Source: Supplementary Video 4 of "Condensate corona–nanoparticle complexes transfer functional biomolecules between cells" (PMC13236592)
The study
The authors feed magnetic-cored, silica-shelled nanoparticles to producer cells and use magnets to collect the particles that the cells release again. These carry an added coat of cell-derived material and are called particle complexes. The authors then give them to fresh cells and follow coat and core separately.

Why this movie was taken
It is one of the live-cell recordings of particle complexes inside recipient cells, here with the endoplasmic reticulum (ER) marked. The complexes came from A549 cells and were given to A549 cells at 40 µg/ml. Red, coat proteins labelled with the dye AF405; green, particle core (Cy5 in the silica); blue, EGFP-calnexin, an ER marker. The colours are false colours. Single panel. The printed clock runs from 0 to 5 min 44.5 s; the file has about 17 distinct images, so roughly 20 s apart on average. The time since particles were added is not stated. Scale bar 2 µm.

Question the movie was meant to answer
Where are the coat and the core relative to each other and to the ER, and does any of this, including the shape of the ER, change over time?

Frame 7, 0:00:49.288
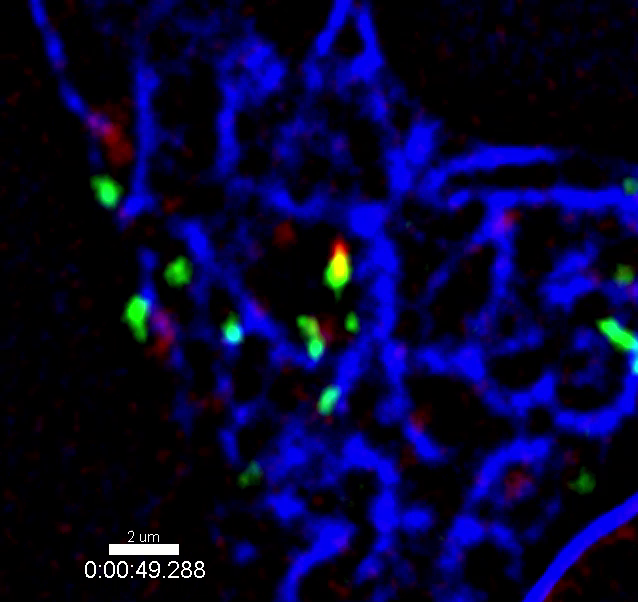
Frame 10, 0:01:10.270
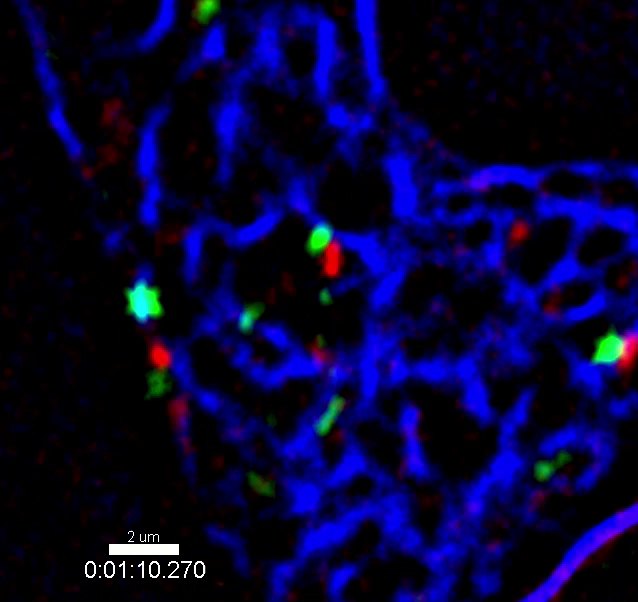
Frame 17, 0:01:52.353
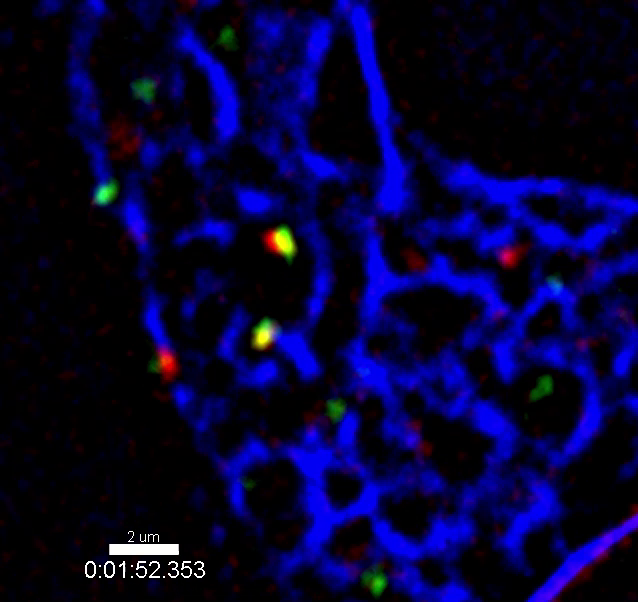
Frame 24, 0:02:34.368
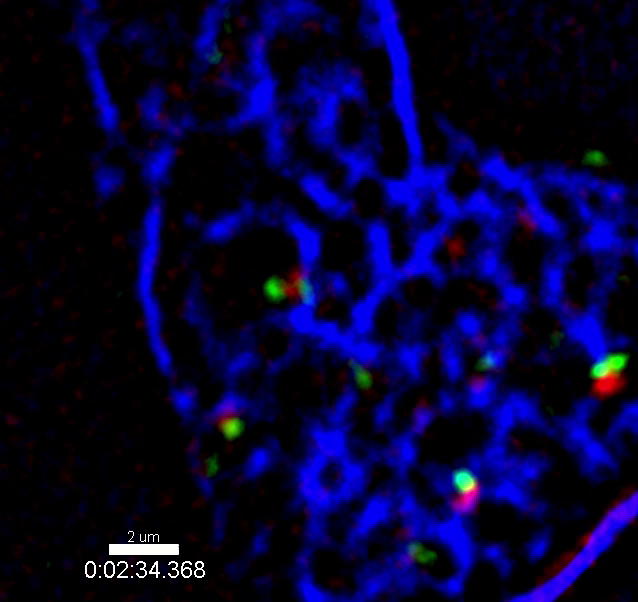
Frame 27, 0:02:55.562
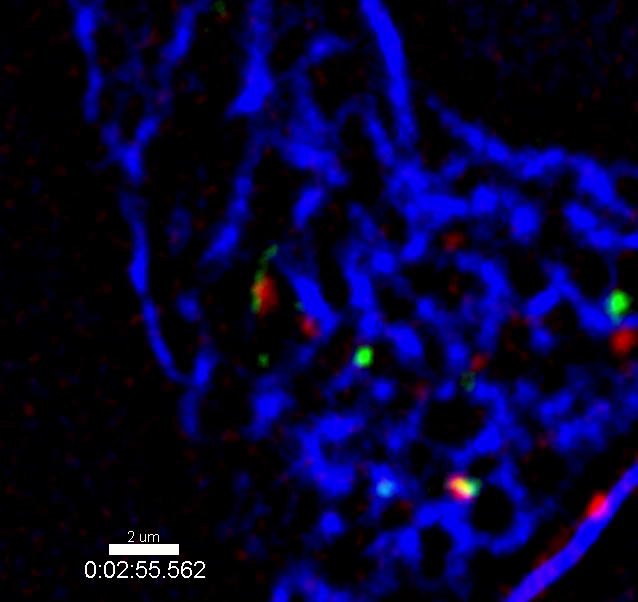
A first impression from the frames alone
Coat-channel signal appears along the presumed nuclear envelope during the movie. Seen: the band has calnexin but no coat-channel signal at 0:00 and 0:28, a faint fringe at 0:49, and signal along its visible length from 1:10. It persists while the band remains in view. Known: the outer nuclear membrane is continuous with the ER. Inference: coat-derived material could be reaching ER-continuous membrane. Against simple EGFP bleed-through, the band already had calnexin at the start and equally bright ER stays mostly free. However, calnexin is clipped in the display, and a focus change or an autofluorescent structure could explain it.

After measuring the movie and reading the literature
Coat-dye signal lights up presumed nuclear rim
In one cell, within about 40 seconds, signal in the colour channel used for the nanoparticles' cell-derived coat appears along what looks like the edge of the nucleus and not along the equally bright neighbouring membrane network, but the movie cannot show whether this signal is coat material.

The decisive controls do not exist in this material: no particle-free cells under the same violet light, no nuclear marker, no z-stack, no unclipped data. The observation can be judged; its cause cannot.

The cell's inner edge carries a smooth, thick calnexin line with an ER-free area beyond it, most likely the nuclear envelope (inference). In this one band of one cell, coat-channel red is absent in 2 of 2 images before 0:49, a one-sided fringe at 0:49, and a ribbon in 10 of 10 images from 1:10 to 4:20. Mean red goes from 3-5 to about 50 and stays at 32-56. Other bright ER keeps a median of 2-3. After onset, no small ER window reaches the band's median in 7 of 10 images, and 0.6-1.4% do in the other three, with coat puncta left in. The smooth calnexin lines at the other cell edges stay at 2-4.

Simple artefacts explain this poorly. Background red does not rise; calnexin width and sharpness show no step at red onset, although width did fall between the first two images. Bleed-through should be present from the start and sit on the calnexin line. Instead red is up to 0.4 um off it and changes side. Exposure-to-exposure motion might cause those swings, but a weak test found no link.

If coat had entered ER-continuous membrane, neighbouring ER should share it, and it does not. Collection at the nuclear periphery fits better. Against it: no punctum is seen feeding the band before onset (contacts come later), red also lies on the cytoplasmic side in frames 24, 27 and 38, and the paper's own pictures show no rim. Fig. 5e(i) shows puncta at the ER-envelope of HEK293 cells and then an evenly red nucleus with a blue rim; Supplementary Fig. 38 shows a filled A549 nucleus; Supplementary Fig. 33 shows cytoplasmic puncta. For it: the paper's blots, SILAC and luciferase support nuclear arrival of coat.

The ribbon is thus related to a reported event but not described; Video 4 is cited for ER remodelling. Endosomes discharging into the envelope (PMC4579783) and vesicle cargo at envelope invaginations (PMC5362417) are known. What would be new is a fast, continuous rim that spares the ER, seen once. I put coat at the nuclear periphery at about 40%, light- or stress-induced signal at 27%, and a focus change at 22%.

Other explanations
1. Light- or stress-induced violet-excited signal at the nuclear edge (autofluorescence, dye photochemistry, free dye binding), about 27%. For: rises under repeated imaging while the ER remodels; no particle-free 405 nm live control found in what I read. Against: no rise elsewhere; fast, then flat. No precedent found. Test not possible here.
2. Focus or section change exposing an already positive rim, about 22%. For: z unknown; band width falls 21 to 16 px between 0:00 and 0:28. Against: no width or sharpness step at red onset. Needs z-stacks.
3. EGFP bleed-through, about 5%. For: calnexin is clipped, so true EGFP on the band could be higher. Against: absent at 0:00-0:28 at the same displayed calnexin; other smooth lines stay at 2-4; red moves to either side of calnexin.
4. Display, deconvolution or registration artefact, about 6%. Motion between exposures could explain the offsets, but they do not follow band displacement (rho 0.05 and 0.30; p 0.87 and 0.40; n about 10, weak) and coat-core vectors were too few to test registration. It could not create the ribbon.

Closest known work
Nearest: PMC13236592 (source, opened). Same dye, ER marker and site: coat at the ER-envelope, then nucleus, in HEK293. Differs: puncta and then uniform nuclear fill.
PMC4579783 (opened, passages): endosomes with fluorescent exotoxin dock at and discharge into the nuclear envelope. Differs: soluble toxin, discrete vesicles, loss often over tens of minutes.
PMC5362417 (opened, passages): extracellular-vesicle material reaches the nucleus through late endosomes in envelope invaginations. Differs: vesicle cargo, invaginations.
PMC8363911, PMC7563309, PMC12224920, PMC6721735: search abstracts only, related docking routes.
LEFT AS NEW, if the red is coat: a continuous rim signal forming in about 40 s in an A549 cell while the connected ER stays free of it, seen once.

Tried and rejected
Repeated or spliced frames: onset falls between distinct images. Global gain rise: background falls. Chance overlap with bright ER: two nulls. Any smooth calnexin line: cell-edge lines stay at 2-4. Constant channel shift: offset changes sign. Motion between exposures: no correlation, weak test. Coat-core vectors as registration check: 0-5 spots, mixed signs, inconclusive. Puncta seeding: contacts come after onset. Frames 45-55 left out of timing: band at the corner, tracing and side assignment fail. Searches for light-induced rim artefacts: no precedent.

